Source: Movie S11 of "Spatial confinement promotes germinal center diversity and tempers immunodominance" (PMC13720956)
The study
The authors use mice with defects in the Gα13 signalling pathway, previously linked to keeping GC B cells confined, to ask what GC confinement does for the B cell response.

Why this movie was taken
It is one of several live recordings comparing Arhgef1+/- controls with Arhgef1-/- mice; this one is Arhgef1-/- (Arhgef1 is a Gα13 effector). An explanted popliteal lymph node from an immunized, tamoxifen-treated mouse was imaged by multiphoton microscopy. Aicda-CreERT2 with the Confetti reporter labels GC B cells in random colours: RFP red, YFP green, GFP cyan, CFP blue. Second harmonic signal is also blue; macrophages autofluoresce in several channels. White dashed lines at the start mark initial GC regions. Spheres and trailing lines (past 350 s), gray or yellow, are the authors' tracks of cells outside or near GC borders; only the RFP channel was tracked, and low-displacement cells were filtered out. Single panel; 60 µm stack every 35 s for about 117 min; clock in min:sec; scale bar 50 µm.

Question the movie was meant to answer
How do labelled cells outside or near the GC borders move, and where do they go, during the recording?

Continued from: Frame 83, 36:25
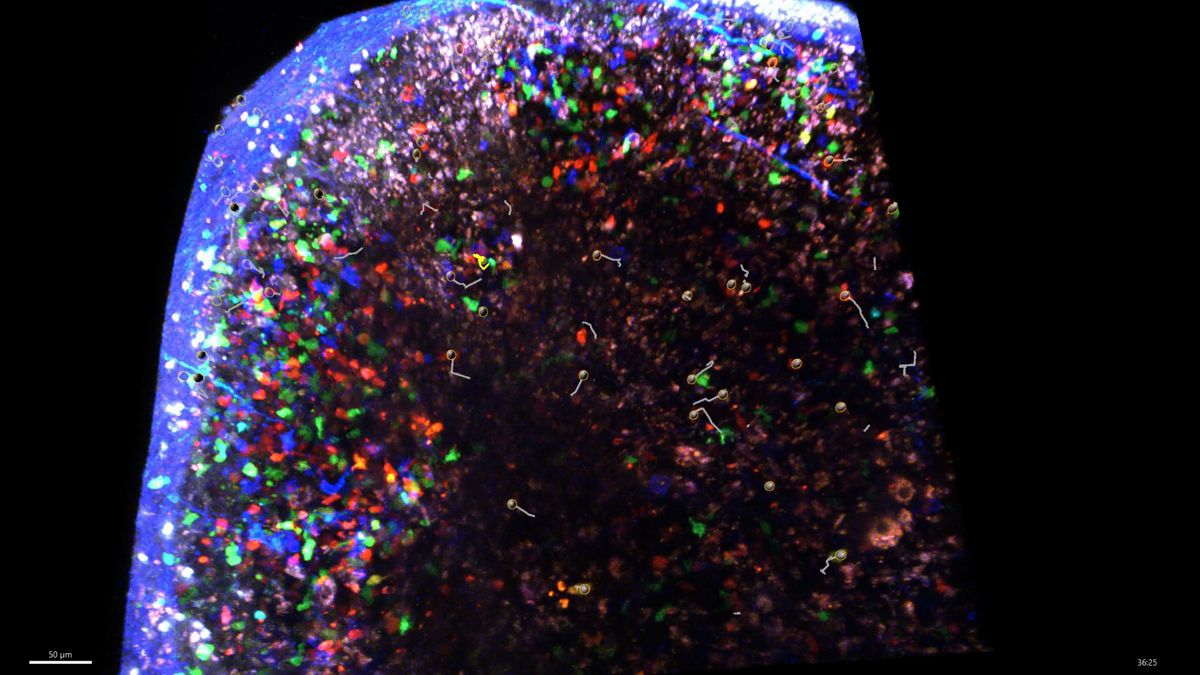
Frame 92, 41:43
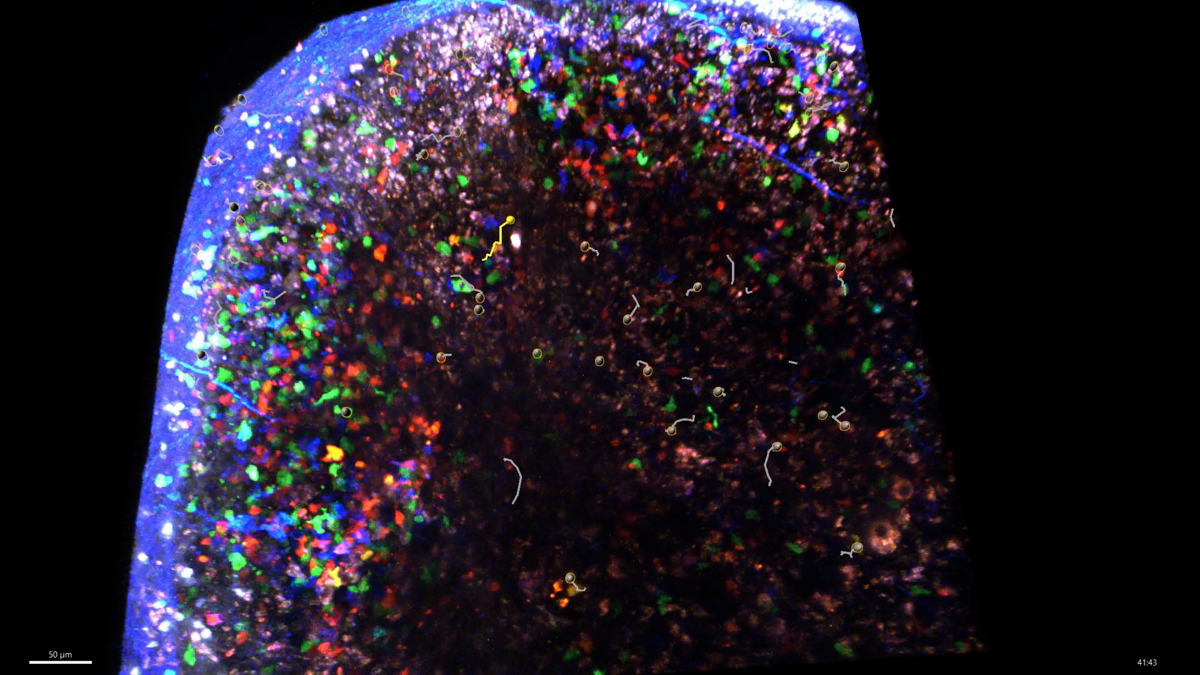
The B cell tracked in yellow has switched from milling to a directed run, showing that its stay in the cluster was temporary. It shifted little for about a minute, then crawled toward the capsule along the inner side of the left GC's border, roughly 40 µm overall and near 12 µm/min in the last two minutes. It now lies about 10 µm inside that border. It passed the bright, probably macrophage, body without stopping, so attachment there is unlikely.

Other tracked RFP cells approach without joining the dense populations. The cell that had crossed the left GC's border moved only about 9 µm farther in and nearly stalled. Deeper, another crawled about 36 µm along that GC's flank, curving toward it before its track ended, destination unknown. A cluster cell, probably the one that had moved farther into the left GC, went about 30 µm back. Two others crawled about 23 µm to the upper GC's initial border, where labelled cells are sparse; one track ended there.

The inward shift noted earlier was therefore brief. Changing polarity still fits best, and both GCs remain packed.

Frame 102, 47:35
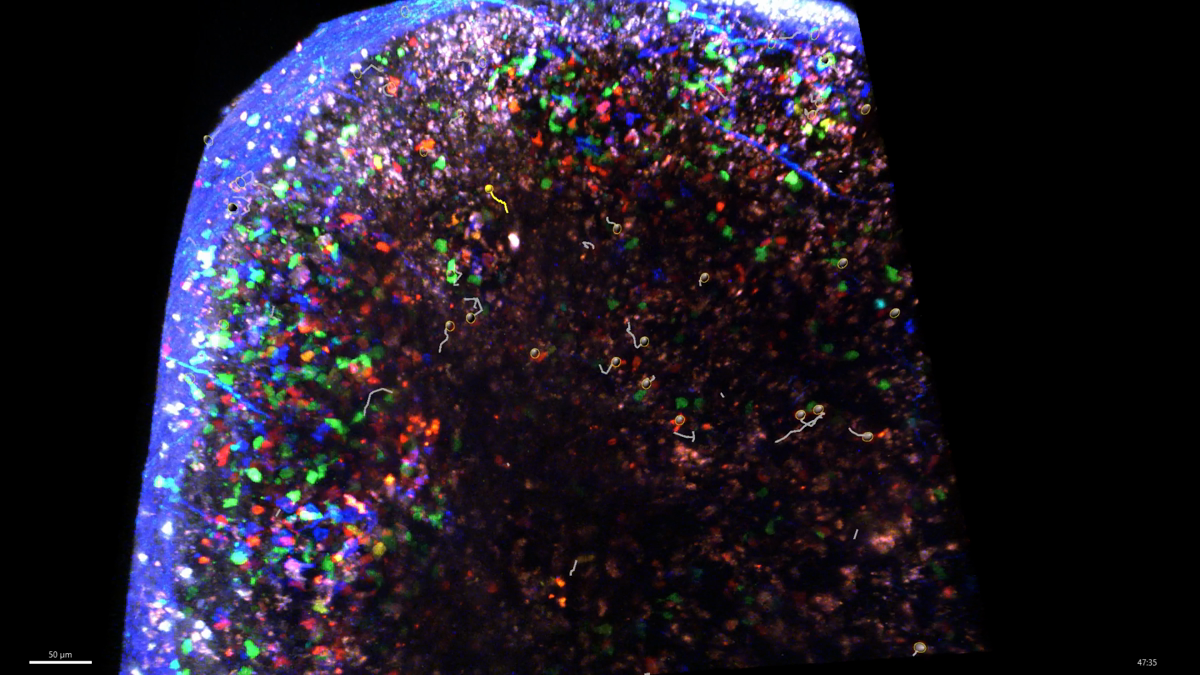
The B cell tracked in yellow keeps travelling toward the capsule, hugging the inner side of the left GC's border, but in bursts: it advanced briefly, paused for about three minutes, then ran roughly 15 µm in the last 70 seconds. Its net gain of about 30 µm carries it farther from the cluster, so this is now a longer departure than its earlier loop, though it has not yet left the outline.

In the left GC, a tracked RFP cell crawled about 40 µm outward, from the dense population into a sparser zone, but it is still about 50 µm inside the initial border. Such movement could feed leakage where Gα13–Arhgef1 restraint is missing; exit was not seen. The cell that had stalled just inside the border resumed crawling, about 26 µm along the inner margin toward the cluster, so it stays within the GC it re-entered.

Deeper, one cell apparently ran about 40 µm away from the left GC within three minutes, then stalled; crossing paths make its identity less certain. Stop-and-go persistent crawling still fits. Both GCs remain packed.

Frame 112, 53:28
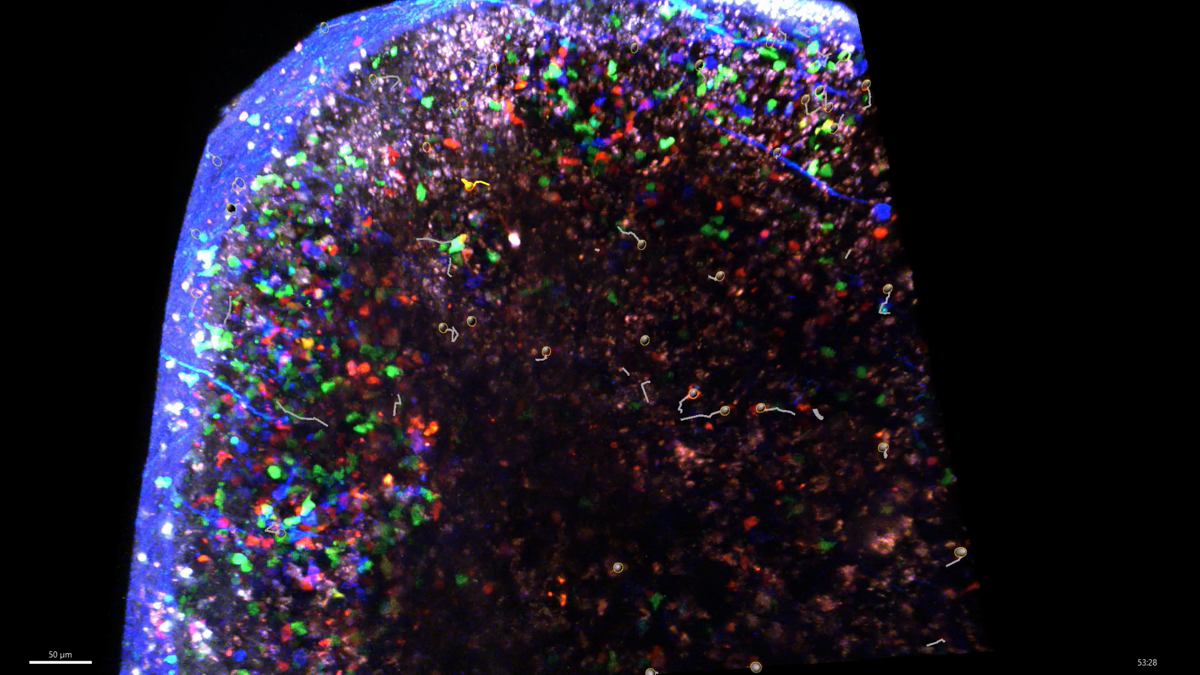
The tracked B cells move both outward and inward within the left GC, without a clear escape. One RFP cell ran about 44 µm from the capsule side toward the deep side in some 3.5 min (about 12 µm/min) before its track stopped. The earlier outward-moving cell slowed and turned, shifting only about 15 µm over several minutes, and its track then ended still almost 50 µm inside the border. Its turn could reflect residual retention without Arhgef1, but ordinary turning would look the same.

Another cell crawled about 30 µm outward from the denser part of the left GC into the cluster near its border in three minutes, then stalled beside a large YFP-bright body. Two cluster neighbours merely milled, so the cluster gains as well as loses members. The yellow-tracked cell veered back from the border into the left GC, about 18 µm in three minutes, and stalled some 12 µm inside, interrupting its departure.

Deeper, one cell moved about 35 µm away from the left GC and another roughly 30 µm toward it, again favouring independent, changing polarity. Both GCs remain packed.

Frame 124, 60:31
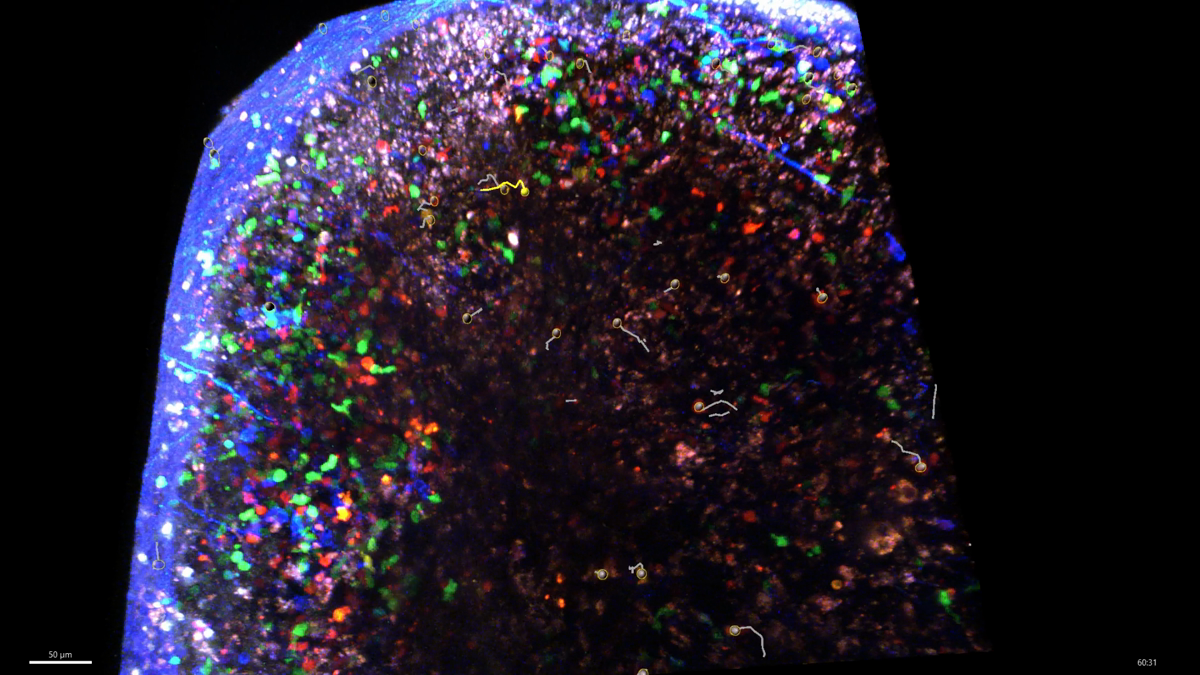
The B cell tracked in yellow has now left the left GC. It reversed, crossed the initial border at about 56 to 57 minutes and crawled roughly 45 µm (6–7 µm/min) into the gap, where it lies about 16 µm outside that border and about 25 µm short of the upper GC's. A second tracked RFP cell came out behind it along the same stretch of border and is a few micrometres outside. Two cells leaving at one place may share a stromal path. A CXCL13 cue from the upper GC could draw them without Arhgef1, although one fresh turn of a random walk would look the same.

Deeper in the node, one tracked RFP cell ran about 33 µm back toward the gap between the GCs, mostly within about two minutes, and another moved about 30 µm toward the left GC. A third, farther away, went about 30 µm the opposite way, so headings remain independent.

Cells in the cluster mostly milled. The large YFP-bright body there broke up and shifted, so it was probably overlapping motile cells. Both GCs remain packed.

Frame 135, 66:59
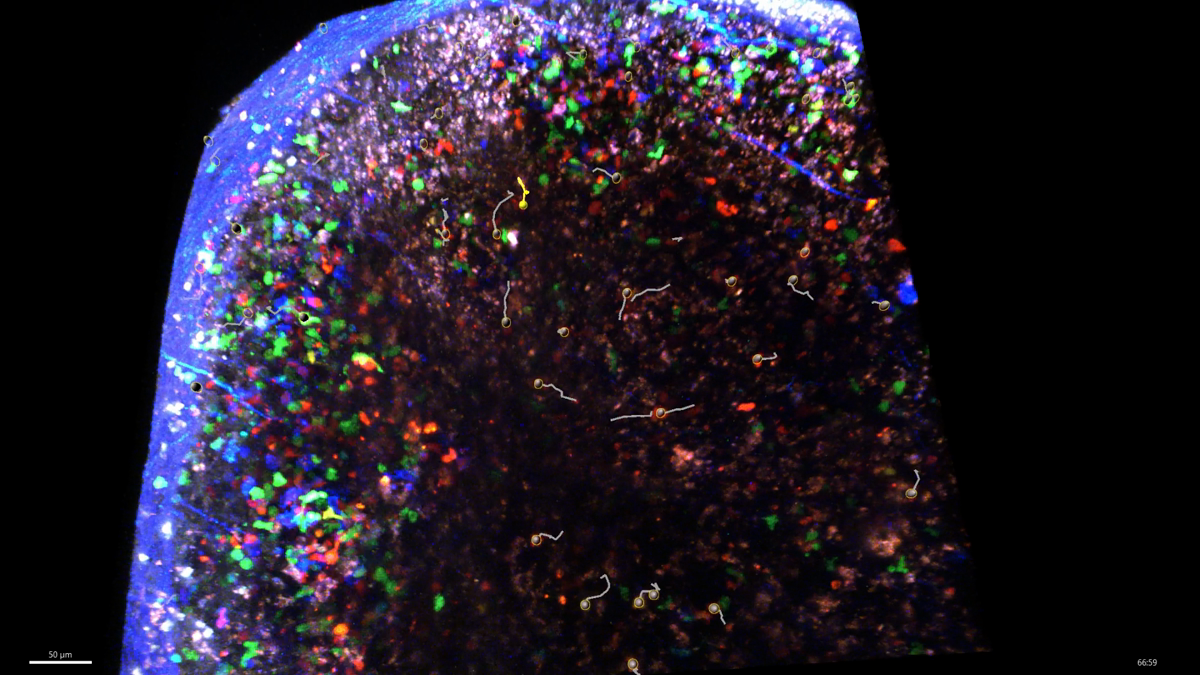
The B cell tracked in yellow did not go on to the upper germinal center. It hovered in the gap for several minutes, never closer than about 20 µm to that GC's border, then fell back to about 6 µm outside the left GC. The second cell that had come out behind it turned too and crawled about 35 µm back inside the left GC's border, into the cluster, so leaving is reversible. At the same time another tracked RFP cell, first seen on that border, crawled about 33 µm deeper and ended about 21 µm outside, so it may have escaped, although its origin inside was not seen. A further cell moved roughly 18 µm along the inside of the upper GC's deep border.

Inside the left GC, a capsule-side cell was slow for several minutes, then ran about 17 µm toward the deep side in roughly 70 seconds, yet remained inside. Outside, two cells went about 20–35 µm toward that GC without reaching it. Deeper still, paths from opposite directions met and crossed, so those identities are uncertain.

Changing polarity still explains these turns, although unseen guidance cues may act locally. Both GCs remain packed.

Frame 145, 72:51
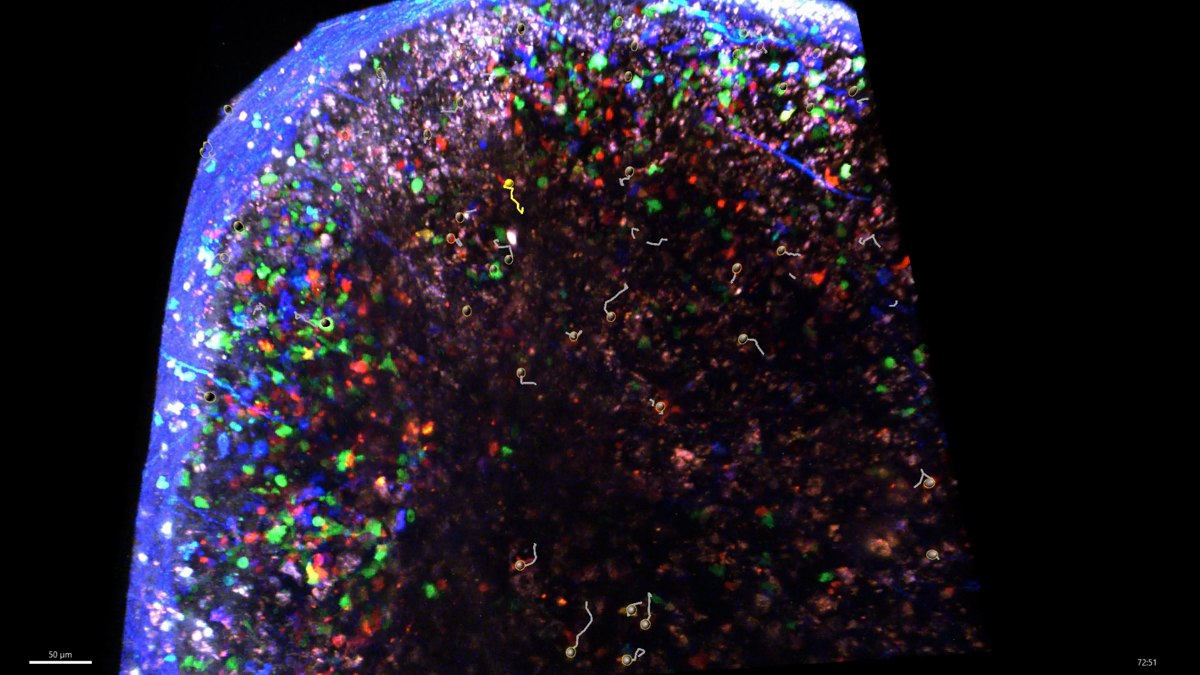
An RFP cell, untracked by the authors, now leaves the left GC across its deep border. It had sat beside stationary RFP cells about 10 µm inside, crossed between about 67 and 69 minutes at roughly 11 µm/min, and ends some 26 µm outside, dimmer but still visible beside a YFP cell. Leakage in this Arhgef1-deficient node is thus seen directly here, though whether it exceeds the control's is not.

The B cell tracked in yellow has turned again. It fell back to within about 2 µm of the left GC's border, then moved about 25 µm toward the capsule through the gap. It remains about 11 µm outside the left GC and nearly 30 µm from the upper one, committed to neither.

Inside the left GC, a tracked cell paused, then ran about 24 µm toward the deep side without leaving, and its neighbours kept rearranging. Outside, one cell approached that GC by roughly 15 µm, then turned along its flank, and another ran about 40 µm deeper, parallel to that flank. Both GCs stay bounded, so retention is partial, with changing polarity dominating outside.

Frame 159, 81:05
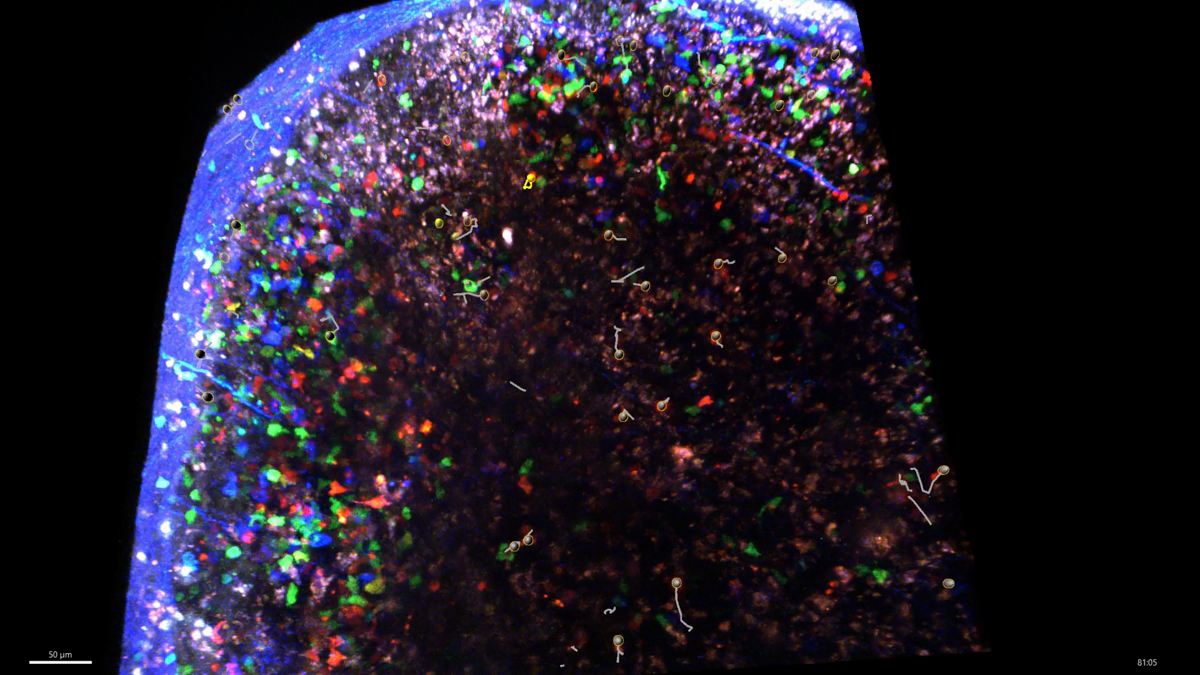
The B cell tracked in yellow has moved across the gap toward the upper GC and slowed before reaching it. It crept about 18 µm, mostly in the first three minutes, then circled nearly in place, and is now about 15 µm from that GC's border and 26 µm from the left GC it left some 24 minutes ago. A weak cue from the upper GC could be slowing it there, although frequent random turning would look similar.

Outliers near the left GC show approach and reversal. Two tracked RFP cells outside its deep flank moved about 10–13 µm toward it and then turned away; one track ended soon afterward. In the cluster inside its border, a cell edged deeper into the GC, ran roughly 20 µm back toward the border in about a minute, then stalled. Repeated turning well short of the border argues against strong chemoattraction at that distance.

Deep in the node, one cell ran about 40 µm toward the upper GC in some three minutes, and another made a hairpin turn. Inside the left GC, a tracked cell made only small shifts. Both GCs remain packed, so partial retention without Arhgef1 still holds.

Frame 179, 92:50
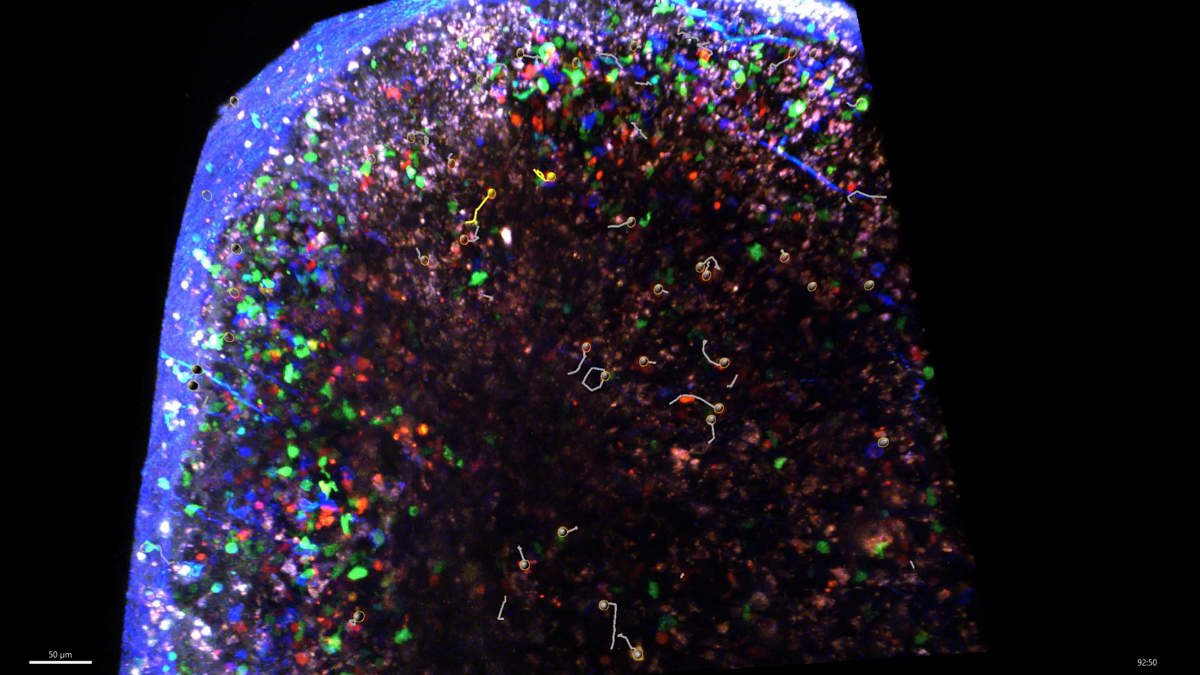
The first yellow-tracked B cell has now reached the upper GC's border. It drew within about 6 µm by 85 minutes and has since stayed 4–10 µm outside, some 35 minutes after leaving the left GC. A second cell highlighted in yellow starts along the same route: it moved slowly in the cluster, 40–50 µm inside the left GC, then turned and ran about 30 µm (6–7 µm/min) to that GC's border, which it has not clearly crossed. A shared route makes a stromal path more plausible, though two selected cells cannot exclude chance.

Deeper, one RFP cell ran roughly 45 µm toward the left GC, then slowed, and its track ended well short of the border. Another near that flank hooked back and crawled deeper, one made a nearly closed loop, and another ran about 40 µm away from the left GC. At the far flank, a cell moved about 30 µm inward from the edge of the tissue, already within the upper GC's outline, before its track ended. Persistent random crawling still dominates, and both GCs remain distinct.

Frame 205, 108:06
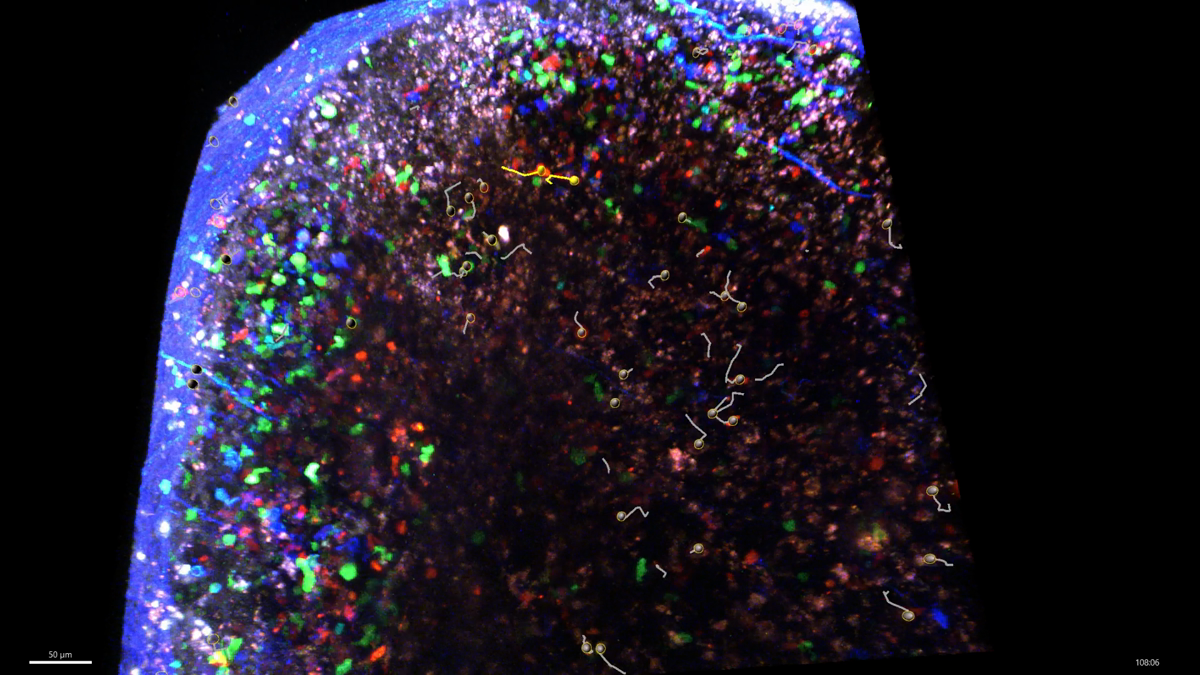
The second yellow-highlighted B cell has crossed from the left germinal center to the upper one's border. It left the left GC at about 96 minutes, paused and hooked back on itself in the gap, then crawled roughly 30 µm to within about 5 µm of the upper border. The first shifted little for most of the interval, then moved on about 20 µm along that border and now lies on it. Two cells making the same crossing show that B cells can pass between GCs here, and a shared stromal path or weak edge cue could guide them. Neither has visibly joined the upper GC's dense population.

Inside the left GC, neighbours diverged: one tracked RFP cell crawled about 25 µm toward the deep edge before its track ended, another about 30 µm toward the capsule. At that edge, several RFP cells barely shifted, with YFP cells lingering beside them, so stable residence coexists with motility.

The cluster inside the left GC's border holds several tracked cells. Deeper, one cell ran roughly 40 µm toward the upper GC, then veered away from the left GC. Persistent random crawling still fits, and both GCs remain distinct.

